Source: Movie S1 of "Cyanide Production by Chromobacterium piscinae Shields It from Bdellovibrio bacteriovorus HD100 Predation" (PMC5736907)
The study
The authors examine predation by Bdellovibrio bacteriovorus HD100, a bacterium that attacks other Gram-negative bacteria, and ask whether secondary metabolites made by the prey bacterium Chromobacterium piscinae, including violacein and cyanide, affect it. They test both free-swimming (attack-phase) predators and predators growing inside prey cells.

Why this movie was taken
It is the untreated control for a companion movie (Movie S2) in which the predators are in HEPES buffer with 200 µM cyanide. Here B. bacteriovorus HD100 cells are in HEPES buffer alone, with no cyanide added. Single panel, greyscale, apparently transmitted light; no fluorescent marker is mentioned for this movie, and the imaging mode is not stated. The paper does not identify the individual dark or bright spots in the field. The printed clock runs from 00:00.000 to about 00:12.300, read as 12.3 s (units not printed); the file has 374 frames, so about 33 ms per frame if evenly spaced. Scale bar 20 µm.

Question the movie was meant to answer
How do the predatory cells move, and how fast, in buffer without cyanide?

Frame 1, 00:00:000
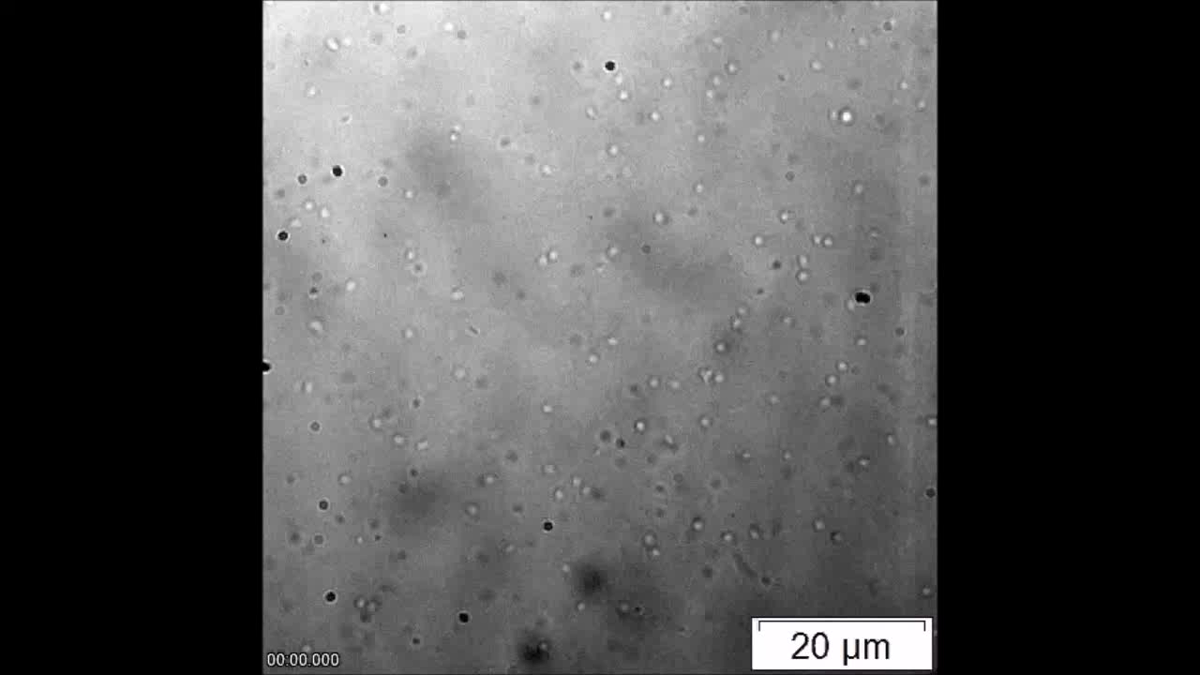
Attack-phase *Bdellovibrio bacteriovorus* are small, curved, non-dividing hunters. Work elsewhere describes a single polar flagellum sheathed by membrane [PMC8289219], which drives each cell at tens of micrometres per second or more until it collides with a Gram-negative prey cell, attaches, and enters the periplasm to grow. Its flagellar motor runs on the proton motive force, which respiration maintains. HEPES supplies no prey and little or no usable fuel, so the cells must pay for swimming by respiring their own reserves, and attack-phase cells are known to burn these quickly. Cyanide blocks haem-copper terminal oxidases, so it could starve the motor; this untreated population sets the baseline for that comparison.

At time zero the predators are dense and mostly dispersed as single cells. Many micrometre-scale bodies lie scattered through the field, and one short, thin rod, about 1 µm long, fits a predator seen side-on. Most of the bright and grey spots are probably similar cells at different depths, since defocus can reverse their contrast and hide their curved shape. One faint, bent body near the bottom is 4–5 µm long, so it is either an unusually long predator or something else. The darkest round bodies lie in exactly the same places in the companion movie of a different sample, so they belong to the optics and are not cells. A single frame cannot show who is swimming; displacement between frames must separate propulsion from Brownian jiggle and drift.

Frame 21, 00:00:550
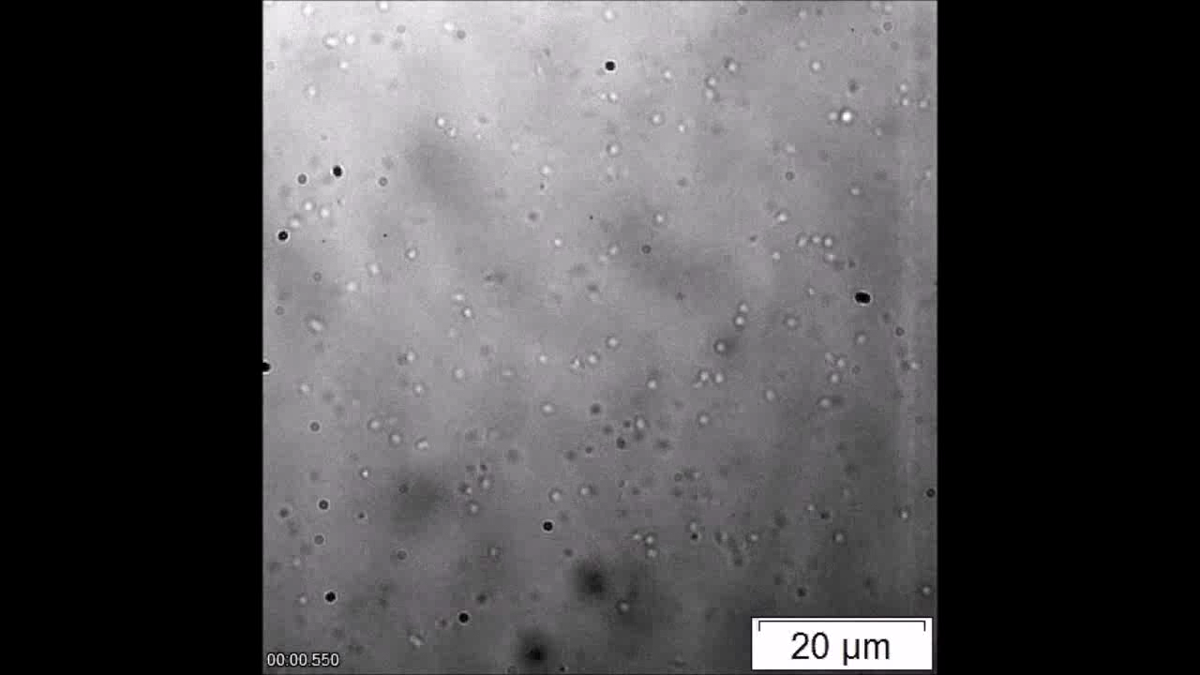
Within about half a second the population splits into mobile and immobile bodies, so many predators are already swimming, probably on their own reserves. Bodies that can be followed step by step for 0.2 s or more travel at about 18 µm/s in the focal plane, most between 16 and 24 µm/s, and head in all directions. Diffusion should carry a free micrometre-sized cell only about 0.4 µm in 0.1 s and would not hold a course, so these paths need flagellar propulsion. Other spots appear or vanish almost in place, as expected when cells swim through the focal plane.

A slow current is also present. The long body near the bottom moves about 2 µm up and left, roughly 4 µm/s, together with other slow bodies. This is several times slower than the swimmers and has one direction, so it cannot explain their divergent paths.

Many bright spots, including close pairs, barely move. Because the fluid drifts past them, they are probably predators stuck to the glass, not free cells with idle motors. The darkest round bodies also stay fixed, as optical dirt must.

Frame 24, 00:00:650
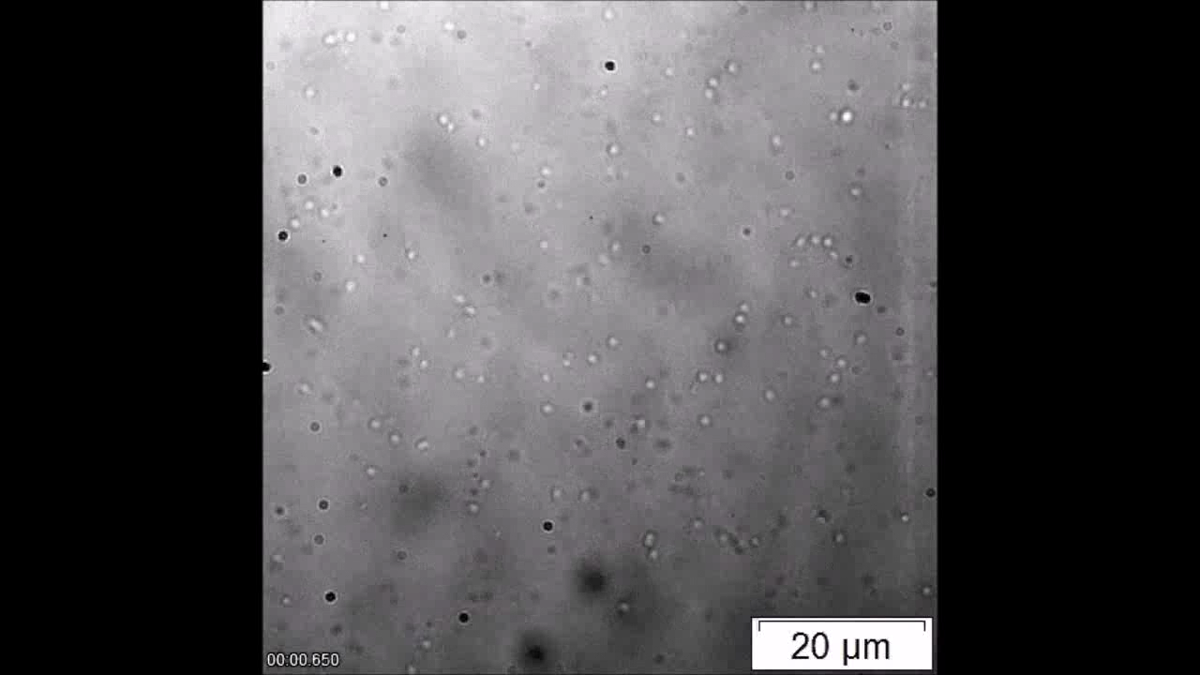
Some predators show sustained, directed swimming, so their flagellar motors are probably turning continuously on the proton motive force from reserves. At this scale a cell has no useful inertia, so each step needs thrust at that moment. In the lower-middle field, a dark body takes two similar steps up and right, covering about 3 µm in 0.1 s, or roughly 31 µm/s in the focal plane. A bright body below it moves steadily right by about 1.7 µm (17 µm/s) until it overlaps a held bright cell. Diffusion would give short, randomly turned steps. Both headings differ from the up-and-left drift, so a shared current cannot carry these cells.

Other bodies followed across this interval move at about 10–30 µm/s and in every direction, which is the spread expected of independently driven cells swimming at different angles to the focal plane. A small dark body present until 0.600 s is gone at 0.650 s, perhaps a cell leaving the focal plane.

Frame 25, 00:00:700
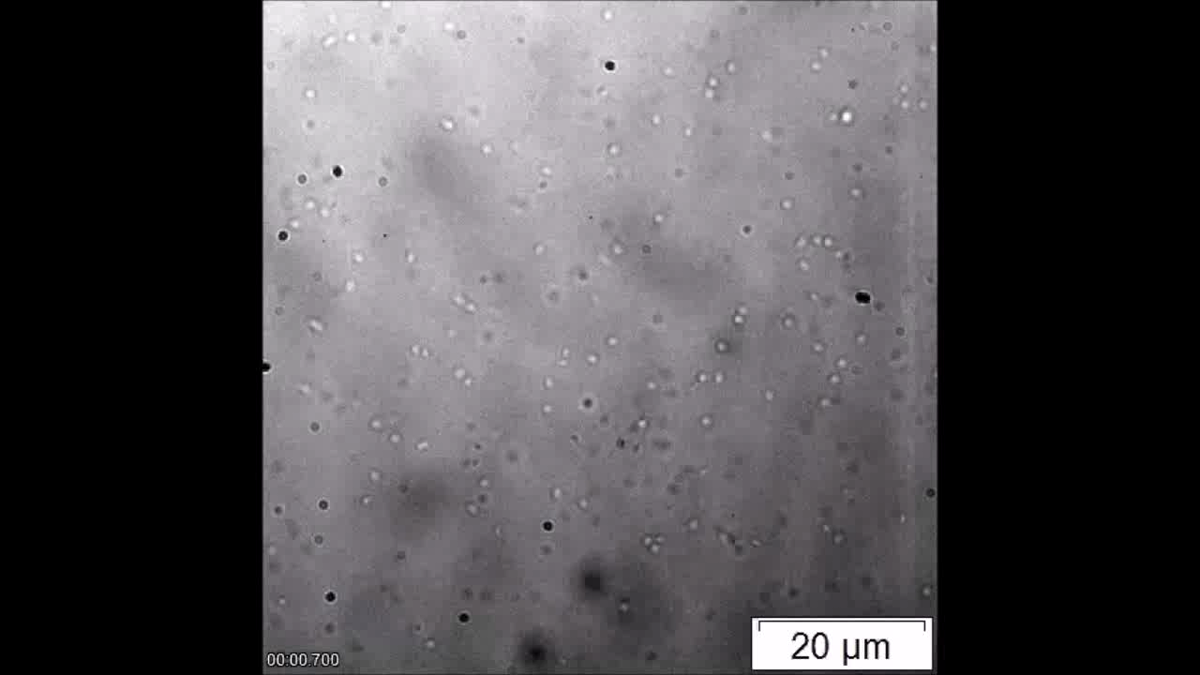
Over these 50 ms the predators keep swimming in different directions, as expected if each cell is driven by its own flagellum. Several bright bodies have likely matches about 1–1.5 µm away, one moving down and right in the upper left and another moving up and left in the upper right. That implies roughly 20–30 µm/s in the focal plane, close to the earlier estimates. A free, unpowered cell should diffuse only about 0.3 µm in this time, but each match is a single step and favours short, easily paired moves.

Some close pairs look like chance encounters between a swimmer and a slower or stuck cell. In the upper left two bodies become one elongated spot. In the lower-middle field, the swimmer that overlapped a held cell appears on its far side, while the held cell stays near its place. The swimmer has probably passed over or around it. Nothing here shows attachment.

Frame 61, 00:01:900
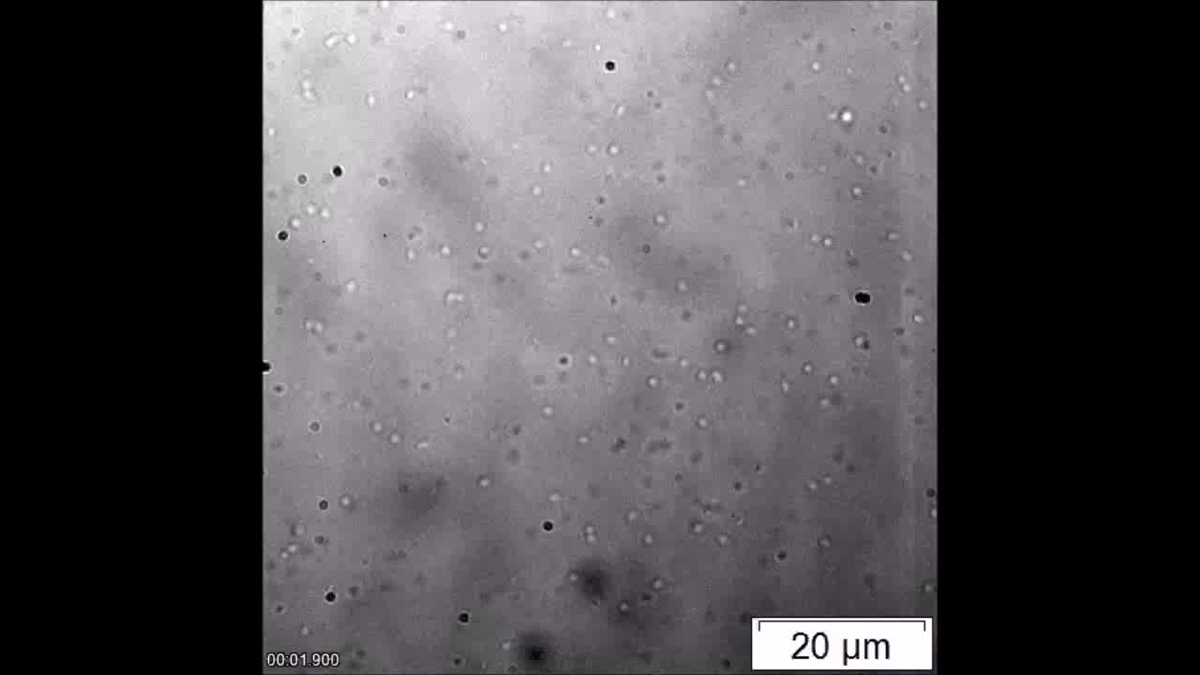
The predators keep swimming throughout this 1.2 s in buffer alone, with no visible sign of a general stop. Bodies followed for 0.2 s or more move at about 19 µm/s in the focal plane and in all directions, much as in the first half-second. A second group is held by the glass: many bright bodies stay within a few tenths of a micrometre, whereas free, unpowered cells should diffuse roughly 1.4 µm and be carried by the slow current. This favours adhesion over idle motors alone, although some may not be predators.

One body changes state. On the right, the upper member of a close pair lingers until about 1.4 s, then moves away to the left in steady steps, covering about 4 µm in 0.5 s while its partner stays put. That is about 8 µm/s, too directed for diffusion but slower than most swimmers. Weak or oblique swimming, drag near the glass, or release into the current could each contribute.

Two pale, ringed dark bodies have left their places; these are probably swimmers at another depth, so dark contrast alone does not identify dirt.

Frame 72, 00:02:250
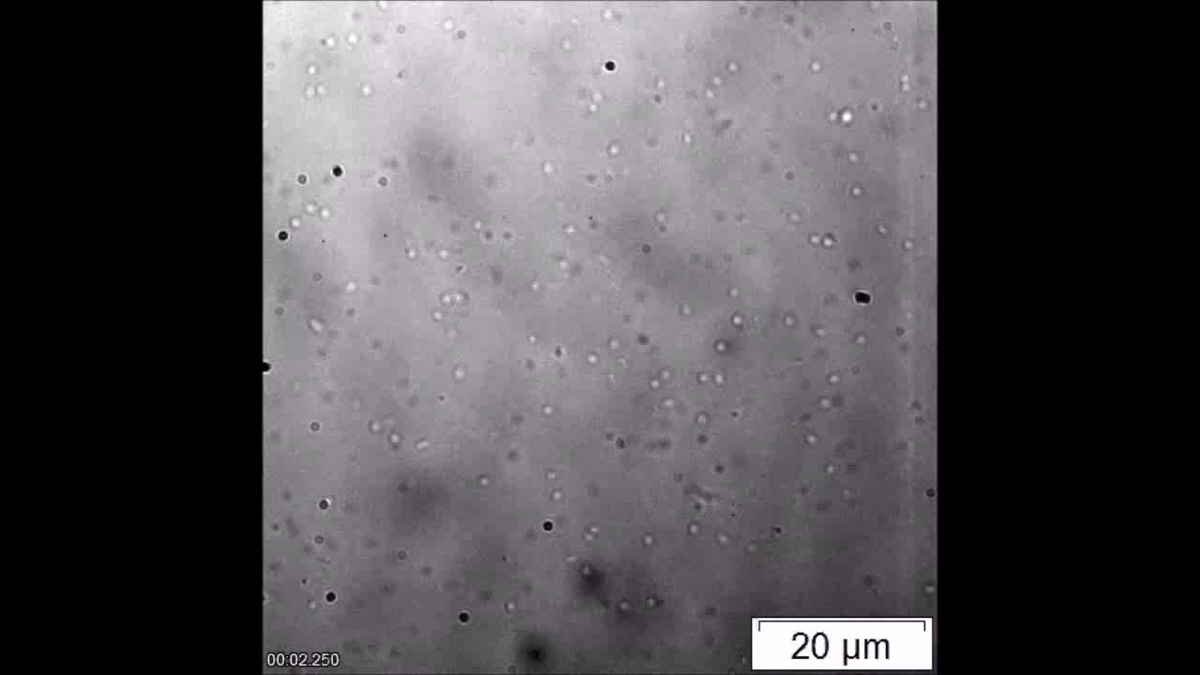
Propulsion in buffer continues, and one predator can be followed long enough to show sustained thrust. Just below and right of centre, a bright body separates from beside a close pair at about 1.95 s. It heads down and left in successive steps, covering roughly 5 µm in 0.3 s, or about 17 µm/s in the focal plane. A free, unpowered cell should diffuse only about 0.7 µm. The pair stays put, so the swimmer probably passed it or briefly touched it; lasting attachment is not supported.

A neighbour takes a similar heading at only about 8 µm/s. Both move partly against the up-and-left drift, so neither is simply carried by it. Another, from a nearby trio, probably moves up and right at about 17 µm/s before its match becomes uncertain. These opposed paths argue against one shared current. The mixed speeds could reflect motor output, surface drag or swimming angle.

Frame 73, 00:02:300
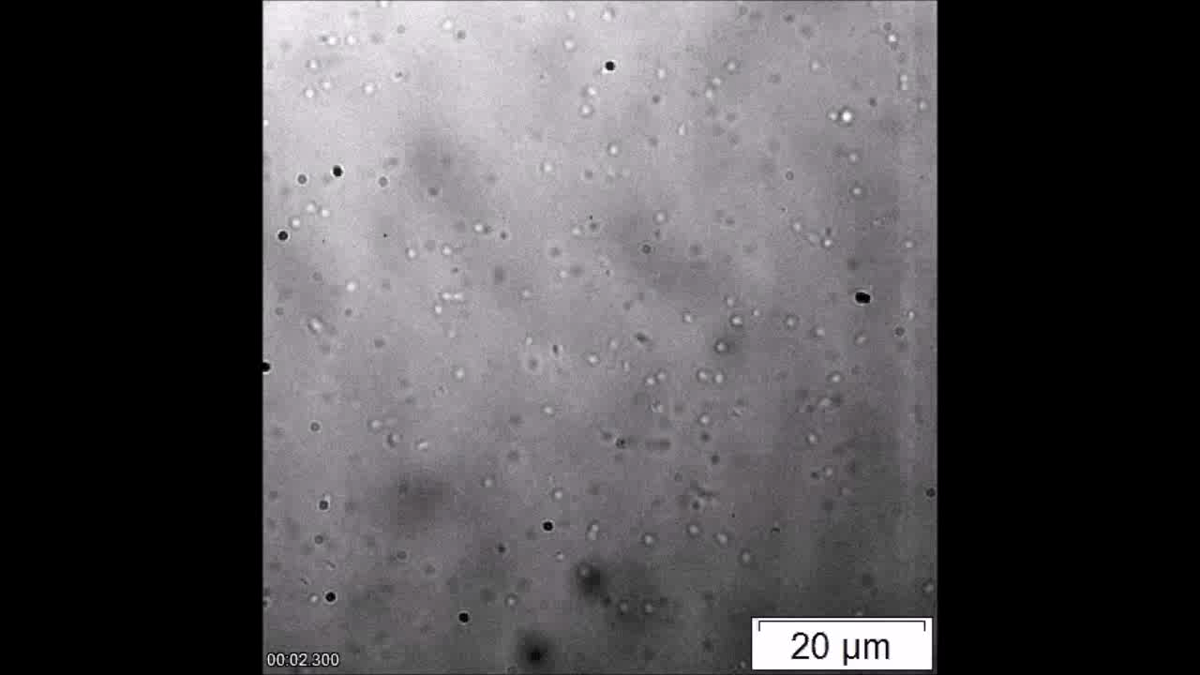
The predators are still swimming at this finer time step, with no sign that propulsion is fading. In 50 ms a free, unpowered cell should diffuse only about 0.3 µm, yet in the lower right a faint bright body probably moves about 1.4 µm down and left, while a small dark one moves about 1.3 µm up and left. Each step implies roughly 25–28 µm/s in the focal plane, close to the earlier estimates, and the divergent paths again fit separately driven cells. These are single-step matches, so they remain tentative.

The bright body also becomes larger and clearer as it moves, so it is probably changing depth too, which would make its measured speed a minimum. The moving dark body supports the view that some dark spots are predators at another depth. Many neighbouring bright bodies shift no more than diffusion allows, so this short interval cannot separate adhered cells from free cells with idle motors.

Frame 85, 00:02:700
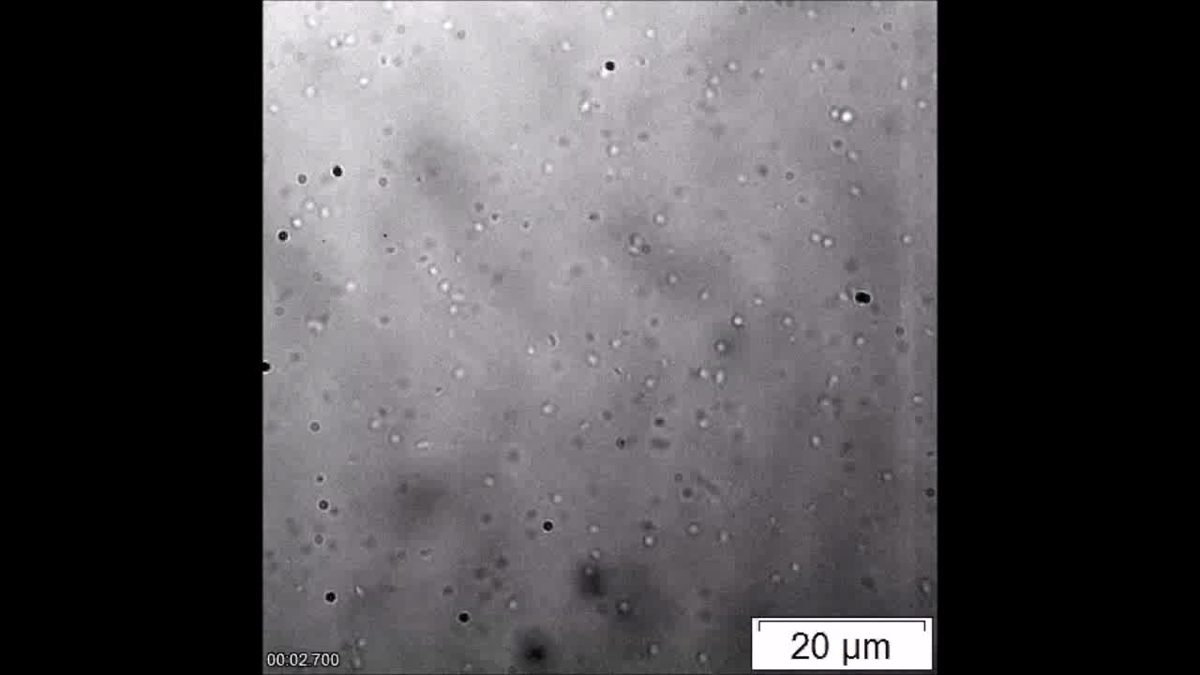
Two predators now keep up steady thrust in buffer for several tenths of a second, as expected if respiration of reserves holds the proton motive force steady. In the lower right, one bright body moves up and left from 2.400 s, covering about 5 µm in 0.3 s (17 µm/s in the focal plane). Its neighbour heads upward and slightly right, about 4.6 µm in 0.2 s (23 µm/s), before its match is lost. A free, unpowered cell should diffuse only about 0.6–0.7 µm in those times. Different speeds and headings in cells so close together favour separate propulsion over a shared current.

The body that brightened at 2.300 s continues downward for 0.1 s at about 24 µm/s, against the slow drift, then bends right and slows to about 8 µm/s. It may have turned toward the vertical or met the glass. Nearby bright bodies hold within about half a micrometre, so the probably adhered group persists.

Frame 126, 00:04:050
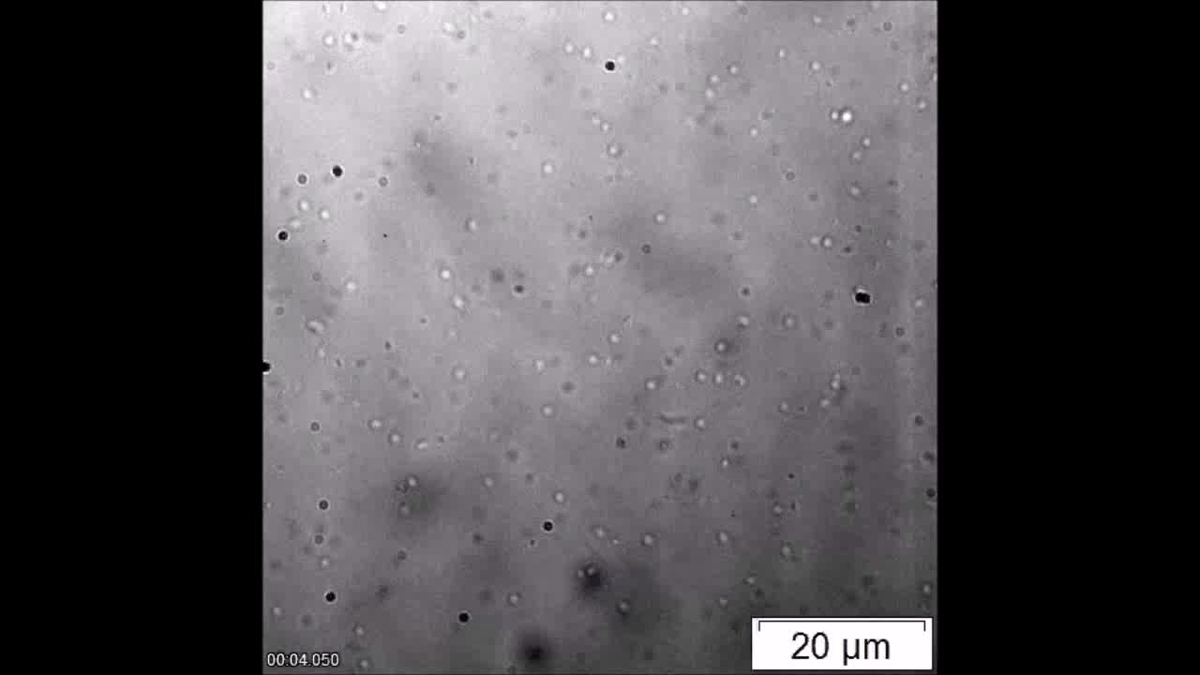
The predators keep swimming through this 1.35 s, with no visible loss of propulsion; bodies followed step by step still move at about 20 µm/s in all directions. In the upper left, a chain of bright bodies breaks up within 0.2 s as its mobile members leave. Of the two left behind, one holds its place and the other creeps upward by about 1.4 µm, then comes to rest and stays. This probably shows a cell being caught by the glass. A streak appears beside another held body at about 3.35 s, then a spot lies on its opposite side at 3.6 s and is gone by 3.8 s. This is probably a passing swimmer, and no lasting attachment follows.

Slow transport is clear. A dark body left of centre moves about 5 µm up and left in 0.9 s. The long body, roughly 3 µm in projection here, travels about 9 µm in a similar direction over the whole interval while changing its orientation. Both average about 6–7 µm/s, too far for diffusion. Their shared course fits a gentle current better than independently steered weak motors. The long body could be an unusually long predator or something else. The diverging fast swimmers still require self-propulsion.

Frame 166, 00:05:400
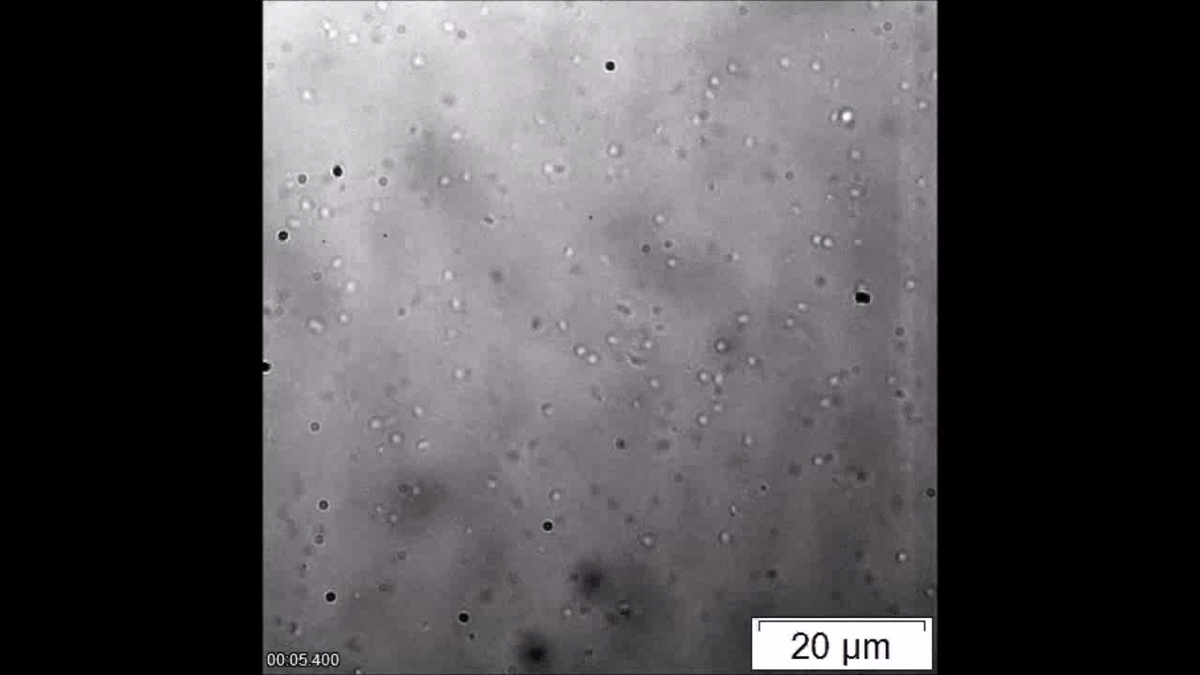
A gentle current looks the likeliest cause of much of the slow movement, with the predators' own swimming superimposed on it. Three separate bodies travel steadily up and left: the long one covers about 8 µm in 1.35 s, a dark one left of centre about 9 µm, and a bright one above it about 6 µm. Parallel courses at roughly 4.5–7 µm/s suit fluid carrying cells at different depths, though slow swimming could contribute. Many neighbours stay within about half a micrometre, as expected if they are stuck to the glass.

The dark traveller passes a stationary grey body without attaching and ends as a short rod, so it is probably a predator turning side-on.

Fast swimming persists on top of this drift. Bodies followed step by step move at about 20 µm/s in the focal plane. One bright body near the bottom climbs about 15 µm by 4.5 s at about 28 µm/s, while another to the upper right of centre moves right, across the drift, at about 16 µm/s. Their motors, not the current, must supply most of this motion, although in-plane speeds include several µm/s of drift, added or subtracted according to heading.

